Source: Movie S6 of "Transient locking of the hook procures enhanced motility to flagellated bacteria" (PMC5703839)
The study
The authors label the flagellar filaments of live Salmonella (single-flagellum strain EM800) and E. coli (strain HCB1737, typically 4-6 filaments) with fluorescent dye and film them swimming in soft agar or in a water-based liquid crystal (about 12 wt% DSCG), a fluid with one preferred axis. They use filament shape (coil diameter and pitch) to infer which way each motor turns.

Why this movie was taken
It belongs to the supplementary section on cells with several flagella, so it should show E. coli HCB1737 in the liquid crystal; the file itself has no strain label. Green is Alexa Fluor dye (488 or 546; which one is not stated) bound to a cysteine in the filament protein FliC. Single panel, 100x fluorescence imaging, 2 ms exposures. The printed clock runs from 0.00 to 11.97 s over 400 frames, about 30 ms apart. No scale bar is visible in the first and last frames.

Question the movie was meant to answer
How are the several filaments of one cell arranged relative to its body and direction of travel, and does that arrangement or their shape change over time?

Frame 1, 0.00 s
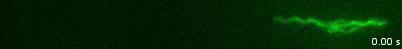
This is probably one E. coli cell with several flagella. Each filament is a long helix of FliC, turned at its base by a rotary motor that can switch direction. In ordinary liquid, motors turning counterclockwise (viewed from outside the cell) keep filaments in the left-handed "normal" form, and these gather into one bundle that pushes from behind. Clockwise rotation can convert a filament to right-handed forms such as semicoiled or curly, which differ in pitch and coil diameter, so shape serves as a readout of motor direction. The liquid crystal adds a preferred axis that resists bending and sideways motion, and the experiment asks how the filaments organise under that constraint.

Here the cell holds filaments off both ends: wavy, labelled strands extend in opposite directions from a thicker middle, nearly along one line, as expected if the fluid aligns them. The body probably lies in that middle, where looped or doubled signal could be filament bases or filaments passing alongside it; the dye targets filaments, so the body's outline is uncertain. Both strands undulate with low amplitude, but without a scale I cannot assign their helical forms. One still frame cannot show travel direction, so which group leads, and whether either is pulling, remains open.

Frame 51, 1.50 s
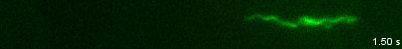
The cell is swimming lengthwise with filaments at both ends, so one group leads the body and the brighter, thicker group trails. This answers the earlier open question about direction. The assembly advances by about a quarter of its length in 1.5 s, slowly at first and about twice as fast after 0.5 s, with little sideways drift, as expected if the liquid crystal guides it along its axis.

The leading filament stays extended, but its base shifts from one side of the body to the other (lower edge at 0.51 s, upper at 1.26 s, lower again at 1.50 s). Probably the body is rolling to balance motor torque and carries an off-axis filament base around with it; slow bending could also contribute.

Overall length barely changes, and I see no clear switch of helical form. The trailing group probably pushes. The leading filament could be pulling by turning clockwise while still left-handed, opposing the motion, or being carried passively; these frames cannot decide.

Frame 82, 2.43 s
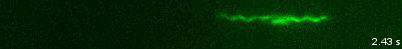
The cell keeps swimming in the same direction with filaments at both ends, covering another quarter of its length in 0.93 s. It moves nearly twice as fast after about 2.13 s as before, while its overall length stays constant. The fine ripples on the trailing group run steadily away from the body, about 10 per second near 1.5 s and about 14 per second by 2.1–2.4 s. A helix turning in place makes such a wave, so the rear filaments are pushing, probably by turning counterclockwise as left-handed normal helices, and faster turning probably drives the speed-up.

The evidence for body roll is now stronger. The leading filament's base goes from the lower side of the body (1.50–1.65 s) to the upper (1.80–2.13 s), back to the lower (2.28 s) and up again (2.43 s), while the bright signal at the rear group's base tends to lie opposite. Bases fixed on opposite flanks of a rolling body would swap this way; bending alone would less easily explain it. The last cycle takes only about half a second, so roll seems to quicken along with swimming.

Both groups show short waves of the same spacing, giving no sign of different helical forms. The leading strand's ripples change by nearly half a cycle per frame, so its motor's direction remains unresolved.

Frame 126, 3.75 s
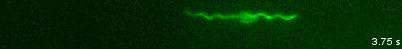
The cell keeps swimming in the same direction with filaments at both ends, but it slows steadily, because its rear bundle turns more slowly. It covers a little over a quarter of its length in 1.32 s, and by 3.3–3.75 s its speed is well under half that just after 2.43 s, so the earlier speed-up was transient. Over the same time the ripples running rearward along the trailing group fall from about 13 to about 6 per second. Neither filament group folds back, leaves its end or shows a clear change of helical form, and overall length stays nearly constant, so the arrangement is not the cause. Whether the motors weakened, or met more resistance, the movie cannot say.

Rolling continues but slows too. The leading filament's base lies low at 2.64–2.88 s, high at 3.09 s and low again at 3.30–3.54 s, with the bright signal beside the body on the opposite flank. The leading strand tilts or arches as its base moves, while the trailing group stays straighter, as expected if an off-axis base is carried around by the body. Whether the leading filament pulls or resists remains unresolved.

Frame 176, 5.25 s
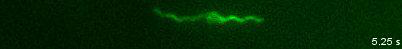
The cell keeps swimming the same way with filaments at both ends, and its slowdown has ended. It covers nearly a third of its length in 1.5 s, perhaps slightly faster between 4.26 and 5.01 s.

Body roll now looks cyclic. The leading filament's base is high at 3.99 and 4.74 s, low at 4.26 and 5.01 s, and near the axis or slightly low at 4.50 and 5.25 s, with the leading tip angled off the axis. These matching shapes, 0.75 s apart, fit a repeating rotation that takes 0.75 s or a whole fraction of it.

At 4.74 s the leading strand and the bright rear group are offset on opposite flanks with a dark gap between them, probably part of the unlabelled body. This argues that they are separate filament sets with separate bases, not one bundle running past the cell. Neither set clearly changes helical form, and whether the leading one pulls remains unresolved.

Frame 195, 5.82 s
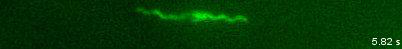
The cell keeps swimming the same way with filaments at both ends, and finer sampling now resolves about one apparent roll. The leading filament's base goes from low (5.25 s) to high (5.34–5.43 s), then down through 5.52 s to low (5.64–5.82 s), while the bright rear base moves oppositely. The start and end shapes nearly match, giving a cycle of about 0.5–0.6 s if no faster turns are missed; the 0.75 s repeat I noted earlier therefore does not look like a fixed period.

The leading strand also carries a broad bend from its base to its tip: a crest near the body at 5.34 s lies mid-strand by 5.64 s and at the tip by 5.82 s. This crest outruns the cell, so the strand is not just threading a fixed track. Probably body roll sweeps a curved, flexible filament around. Such a forward wave would tend to resist swimming, but the short helical ripples, whose rotation is unresolved, could still pull. Neither group clearly changes helical form.

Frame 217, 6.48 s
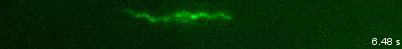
The cell keeps swimming in the same direction at a similar pace, covering about 15% of its length in 0.66 s, and the rolling cycle repeats. A second broad crest leaves the leading filament's base at 5.94 s, reaches mid-strand by 6.15 s and the tip by 6.48 s, when the strand again looks as it did at 5.82 s. Crests have now appeared near the base about 0.6 s apart, which supports the cycle estimated earlier if no faster turns are missed.

The bright rear base still moves oppositely: low at 5.94–6.03 s, when the leading base is high, then high at 6.27–6.36 s, when it is low. This favours body roll as the driver over independent bending of the filament. The trailing group keeps its short ripples but not the broad bend, probably because several bundled filaments are stiffer. The crest moves forward several times faster than the cell, so this slow motion probably adds resistance. Neither group clearly changes helical form, and whether the leading filament's own rotation pulls remains open.

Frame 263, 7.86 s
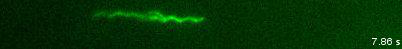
The cell keeps swimming in the same direction with filaments at both ends, covering about a quarter of its length in 1.38 s, a little slower on average than just before. Rolling continues: the leading filament's base is high at 6.93 and 7.62 s while the bright rear base is low, and the rear base is high at 7.17 s as the leading base drops. The leading strand repeats its shape, with a broad crest mid-strand at both 7.17 and 7.86 s, suggesting a cycle near 0.7 s, though this coarser sampling could miss faster turns.

The leading tip nearly stalls from 6.93 to 7.41 s while the rear end advances, then moves ahead again. This reversible change of up to about 8% in apparent length probably reflects bending or the faint tip leaving focus, not a new helical form.

At 7.86 s two strands converge behind the body, probably filaments from separate bases joining the trailing bundle. The leading motor's direction remains unresolved.

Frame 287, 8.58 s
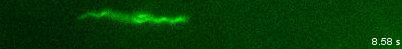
The cell keeps swimming the same way with filaments at both ends, and one full apparent roll fits this interval. The leading filament's base is low at 7.98 s, high by 8.34 s and falling again by 8.58 s, while the bright rear base moves oppositely. At 8.58 s the shape nearly repeats that at 7.86 s, supporting a cycle near 0.7 s, slower than the earlier 0.5–0.6 s if no faster turns are missed.

The cell covers about 14% of its length per cycle, close to the earlier advance despite the slower pace. Roll and swimming therefore seem to slow together, as expected if motor rotation drives both, though the estimates are rough.

The two strands converging behind the body return at the same roll phase. They more likely show a fixed layout of separate bases, rather than filaments newly joining the bundle. A trough also travels to the leading tip, so the bend still moves forward faster than the cell. No helical-form switch is evident; pulling remains unresolved.

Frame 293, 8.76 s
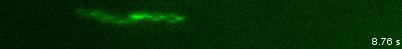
The cell rolls steadily through roughly a quarter to a third of a turn while swimming on in the same direction, advancing about 3% of its length in 0.18 s. Frame by frame, the leading filament's base sinks and the bright rear base rises to the opposite flank, leaving a clear step between them by 8.67–8.73 s. This change is gradual at 30 ms spacing, so missed extra turns are now unlikely here, which strengthens the reading of a cycle near 0.7 s as true slow body roll.

The leading strand's crest moves from mid-strand to the tip as a trough deepens at its base, continuing the forward bending wave. The short ripples on both groups now flip by about half a cycle from one frame to the next. This is expected of filaments turning around 16 times per second, more than ten times faster than the body rolls. At that rate the two directions look alike, so here the ripples cannot give either group's direction, although slower turning earlier showed the rear group's ripples running away from the body. Neither group clearly switches helical form.

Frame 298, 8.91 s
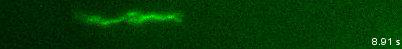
The cell keeps rolling and swimming in the same direction, advancing about 2% of its length in 0.15 s, so neither its pace nor its two-ended filament layout changes. The roll now passes its turning point: the leading filament's base, lowest at about 8.76 s, climbs back toward the axis by 8.91 s. The bright rear signal beside the body changes from one compact high strand to broader, partly doubled signal by 8.85–8.91 s, probably because filament bases now project onto different sides. This timing fits the roll of about 0.7 s estimated earlier.

The trough that formed at the leading base travels to mid-strand, covering roughly a fifth of the cell's length while the raised tip sinks toward the axis. It moves many times faster than the cell, so body roll is still probably sweeping a curved filament around. The short ripples remain too irregular to track. No switch of helical form is evident, and pulling by the leading filament is still undecided.

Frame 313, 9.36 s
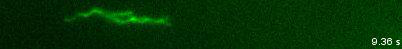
The cell completes another apparent roll while swimming on in the same direction, covering roughly 10% of its length in 0.45 s, perhaps slightly faster than just before. The leading filament's base rises to its high point by 9.06–9.12 s while the brightest rear-base signal drops to the opposite flank. A crest then runs from beside the body to mid-strand by 9.36 s, about a quarter of the cell's length in 0.3 s, so the forward bending wave persists.

Two strands flank the middle of the cell again at 9.36 s, as at 7.86 and 8.58 s. This third return at a similar roll phase, 0.72–0.78 s apart, strengthens the case for fixed bases on a rolling body. The upper strand now looks continuous with the leading filament and ends beside the body, so that filament may attach along the flank rather than at the front pole; overlap in projection could also explain this. No helical-form switch is evident, and pulling remains undecided.

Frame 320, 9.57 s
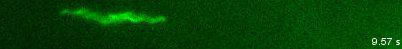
The cell rolls through roughly another quarter turn while swimming on in the same direction, advancing about 4% of its length in 0.21 s with no clear change of pace. The leading filament's base sinks below the axis and the bright signal on the opposite flank rises, repeating the sequence seen from 8.58 to 8.76 s almost 0.8 s later. The recurrence again fits a rolling body carrying fixed, off-axis filament bases.

Along the leading strand, the crest travels from mid-strand toward the tip and a trough follows from the body, each covering about 15% of the cell's length, several times the cell's own advance.

The doubled strands beside the body merge into one bright, raised strand by 9.54 s, and this slopes smoothly into the trailing group. That weakens my suggestion that the upper strand belonged to the leading filament; crossing filaments in projection could produce both appearances. Neither group visibly switches helical form, and the leading motor's direction remains unresolved.

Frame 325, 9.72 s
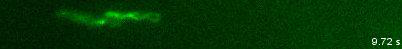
The cell reaches the turning point of its roll while swimming on in the same direction, advancing roughly 3–5% of its length in 0.15 s. The leading filament's base stays at its low extreme throughout, and the rear strand stays on the opposite flank; from about 9.66 s they are separated by an abrupt step. This again fits separate filament bases on a rolling body, seen nearly edge-on to their offset. By 9.72 s the step is already slightly deeper than at the same point of the two rolls before, so the leading strand meets the body at a sharper bend.

The earlier crest runs out to the leading tip by about 9.63 s, leaving that strand as a nearly straight slope down to its base. The next trough has not yet moved outward.

By 9.72 s a faint second strand shows beneath the bright rear one, much as at 8.85–8.91 s. The doubling recurs about 0.8–0.9 s later, within the spread of earlier roll times, so the roll has not clearly slowed yet. No helical-form switch is evident, and pulling remains undecided.

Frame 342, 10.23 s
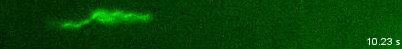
The cell's roll falters, and the leading strand fails to swing back to the upper flank as it did in earlier cycles. After 9.72 s its base creeps up only to about the level of the rear group by 10.23 s, whereas after 8.76 s it had crossed to the opposite flank within about 0.4 s. The trough spreads outward along the strand by about a fifth of the cell's length, again outrunning the cell, but no crest follows it. The whole strand ahead of the body is left lying low, joined to the raised front of the body by a sharp bend. By about 10.0 s this bend is roughly twice as deep as in the previous rolls, so the strand is probably buckling at its base rather than just being carried round.

The rear bundle keeps turning meanwhile: its ripples run away from the body again, at about 8–10 per second, slower than before. The cell advances about 8% of its length in 0.51 s, also slower, as expected if this bundle drives it. From 9.81 to 10.05 s strands flank a dimmer centre, probably the unlabelled body, and signal then fills this gap, probably as filaments overlap in projection.

The leading strand keeps its ripples at nearly the same spacing, so no helical-form switch is evident. Whether it pulls or resists remains undecided.

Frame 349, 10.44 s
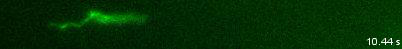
The leading strand is being pressed toward the body rather than carried ahead of it. Its tip stops advancing from about 10.3 s while the rear end moves on by 4–6% of the cell's length, so the assembly shortens. The strand stays low for its whole exposed length and meets the raised front of the body through the same sharp bend, with no new crest running out. The roll has therefore stalled: the bend has now kept the same sense since about 9.66 s, longer than the low phase of the preceding rolls.

The rear bundle is still working, since ripples continue to run away from the body at roughly 8–9 per second. A pushing bundle behind and a strand that no longer advances in front would load the leading strand in compression, and the bend at its base is where a flexible hook would give way. A local obstacle or added drag at the front could do the same.

The strand's ripples persist, slightly closer together than before, perhaps by 10–15%. That fits a strand compressed or tilted, and gives no sign of the wide coils expected after a large change of helical form. Its motor direction is still undecided.

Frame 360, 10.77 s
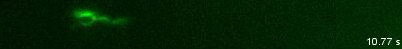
The leading filament folds back past the cell body, ending the two-ended arrangement held since the start. Its tip does not just wait for the body to catch up: from about 10.50 s it moves backward through the fluid by roughly 15% of the former cell-plus-filament length in about 0.2 s, while the body advances. The signal at its base rises into a broad fold, and by 10.77 s no forward strand is visible and a loop encloses a dark oval, probably the unlabelled body with filament passing around it.

This rearward slide suggests that the filament is driven back rather than merely dragged. A left-handed filament turning counterclockwise at the front would press toward the body, resist swimming, and screw itself rearward once its base bends far enough. In a model of cells with flexible hooks, counterclockwise filaments fold to the rear in this way while clockwise, pulling ones do not (PMC6048115). The leading strand therefore probably opposed the swimming, although its rotation is not resolved here.

The rear end advances about 15–17% of the former length in 0.33 s, two to three times its earlier speed. Ripples are still visible on the shortening strand at first, so the loop is more likely an elastic fold than a switch to a wide coiled form, though a motor reversal is not excluded. The stalled roll and sharpening bend were probably the start of this buckling.

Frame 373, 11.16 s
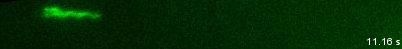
The cell now swims as a compact, one-ended runner, because the former leading filament has gone to the rear: it lies along the body and in the trailing bundle, with no strand ahead. The open loop seen at 10.77 s closes within about 0.06–0.2 s, leaving a broad front that tapers into a tail. Relative to background, the tail becomes about 60% brighter than before the fold and the body region about 20–30% brighter, together roughly making up for the lost forward signal. The filament was therefore kept, not shed, and much of it probably joined the rear bundle. The length of body plus tail is nearly what it was before.

The initially tilted cell swings back toward its line of travel by about 11.10 s, probably helped by the liquid crystal's resistance to misalignment.

The cell covers a little under half its present length in 0.39 s, nearly three times its earlier usual speed, and the pace outlasts the fold. This fits a filament that opposed the rear bundle and now adds to it; loss of drag alone could also contribute. The broad front is probably filament running back along or around the body. The wide loop was short-lived and the tail shows narrow ripples, which again favours a passing fold over a lasting coiled form.

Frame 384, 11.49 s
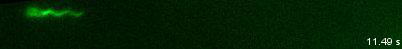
The cell keeps swimming the same way as a compact, one-ended runner, but it slows as its rear bundle turns more slowly. It advances about 30% of its present length in 0.33 s, keeping the recent pace until about 11.28 s and then falling to roughly half of it. No forward filament returns and overall length holds steady, so regained front-end drag does not explain the slowing. The ripples of the tail now run clearly rearward, away from the body, at about 8 per second, slower than just after the fold, when they were near the limit this frame rate can follow. The bundle is therefore still pushing, probably by counterclockwise turning.

Even at this slower rate, each ripple cycle carries the cell about twice as far as before the fold, roughly a quarter of a ripple length instead of an eighth. Loss of an opposing filament, or its addition to the bundle, would explain this gain better than faster motors would.

The trailing filaments form a clear narrow, wavy tail with the same ripple spacing as before, so no lasting change of helical form shows there. At 11.43 s the edges of the blunt front outline a dimmer oval, probably the unlabelled body with filaments lying along or around it.

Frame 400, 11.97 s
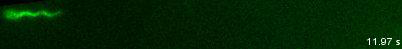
The cell regains speed without changing its filament arrangement, because its rear bundle turns faster again. It advances nearly 40% of its present length in 0.48 s, slowly until about 11.64–11.73 s and then roughly twice as fast, close to its pace just after the fold. The ripples running rearward along the tail rise from about 8 to about 12 per second over this time. Overall length stays nearly constant and no strand reappears ahead, so the slowdown was a temporary dip in bundle rotation, from changing motor speed or local resistance, not a return of front-end drag.

The trailing filaments remain a narrow, wavy tail. At the broad front, signal again outlines a dimmer area at 11.82 s, which supports filaments lying around or alongside the unlabelled body. The wider signal shifts from one flank at 11.88 s to the other at 11.97 s, which may reflect continued rolling, though one swap gives no rate.

The one-ended arrangement has now lasted about 1.2 s, so it is more than a momentary fold. The rear bundle pushes throughout, and the former leading filament probably works with it, but its own turning cannot be seen separately.

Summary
Probably one E. coli cell swims in a liquid crystal that favours motion along one axis, driven by rotary motors turning helical FliC filaments. From 0.00 to about 10.5 s, filaments extend from both ends, nearly in line with travel: a thinner leading strand and a brighter trailing group. Ripples run rearward along the trailing group at about 6–15 per second whenever they can be followed, so it pushes, and the cell swims faster when they run faster. The filament bases repeatedly swap flanks, probably because the body rolls against motor torque, with cycles of about 0.5–0.9 s until about 9.3 s. Each roll sends a broad bend out along the leading strand and accompanies an advance of about 15% of the cell's length. The next roll falters after about 9.7 s: the leading strand stays low and a sharp bend deepens where it meets the body. Its tip stops advancing from about 10.3 s, then from 10.50 s moves backward as the strand folds over the body, forming an open loop at 10.77 s that closes by about 10.97 s. The cell continues the same way as a compact, one-ended runner with a wavy tail, at roughly twice its earlier long-term speed, with a dip between about 11.3 and 11.7 s.

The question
The movie answers most of this. Filaments lie both ahead of and behind the body, along the direction of travel (0.00, 5.82, 8.91, 10.23 s). The arrangement changes from two-ended to one-ended between 10.50 and 10.77 s, and stays so to 11.97 s without a reversal of swimming. The forward signal is then recovered in the brighter tail and body region, so the filament probably joined the rear bundle and was not shed. Both groups keep narrow, equally spaced ripples up to the fold, and the tail keeps that spacing after it, so no lasting switch of helical form shows; the wide loop is probably an elastic fold. The rear bundle probably turns counterclockwise as left-handed normal helices, though handedness is not visible. The leading filament's direction of turning is not resolved, because it turns near the limit this frame rate can follow.

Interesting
First, body roll, swimming speed and the rear bundle's turning vary together over many cycles. Confidence is fairly high for the link. The forward-running bend probably arises because a rolling body cranks a flexible filament from an off-axis base. Labelling the body in a second dye and filming above 500 frames per second would test it.

Second, the leading strand probably opposes swimming. Its tip slides backward when it folds, and afterwards each ripple cycle of the rear bundle carries the cell about twice as far. Confidence is moderate, since this is one event. Comparing many folds would help, including in cells locked in counterclockwise rotation.

Third, the fold may need no motor reversal. The roll stalls and the bend at the strand's base deepens for almost a second first, as in buckling under compression; models predict that counterclockwise filaments on flexible hooks fold to the rear (PMC6048115), and E. coli unable to switch its motors can still move its bundle to the other end of the body with filaments in the normal form (PMC7326100). Confidence is moderate to low. What triggers it is unknown; CheY mutants, hook-stiffness mutants and polarised imaging of the liquid crystal could separate motor, elastic and local-resistance causes.

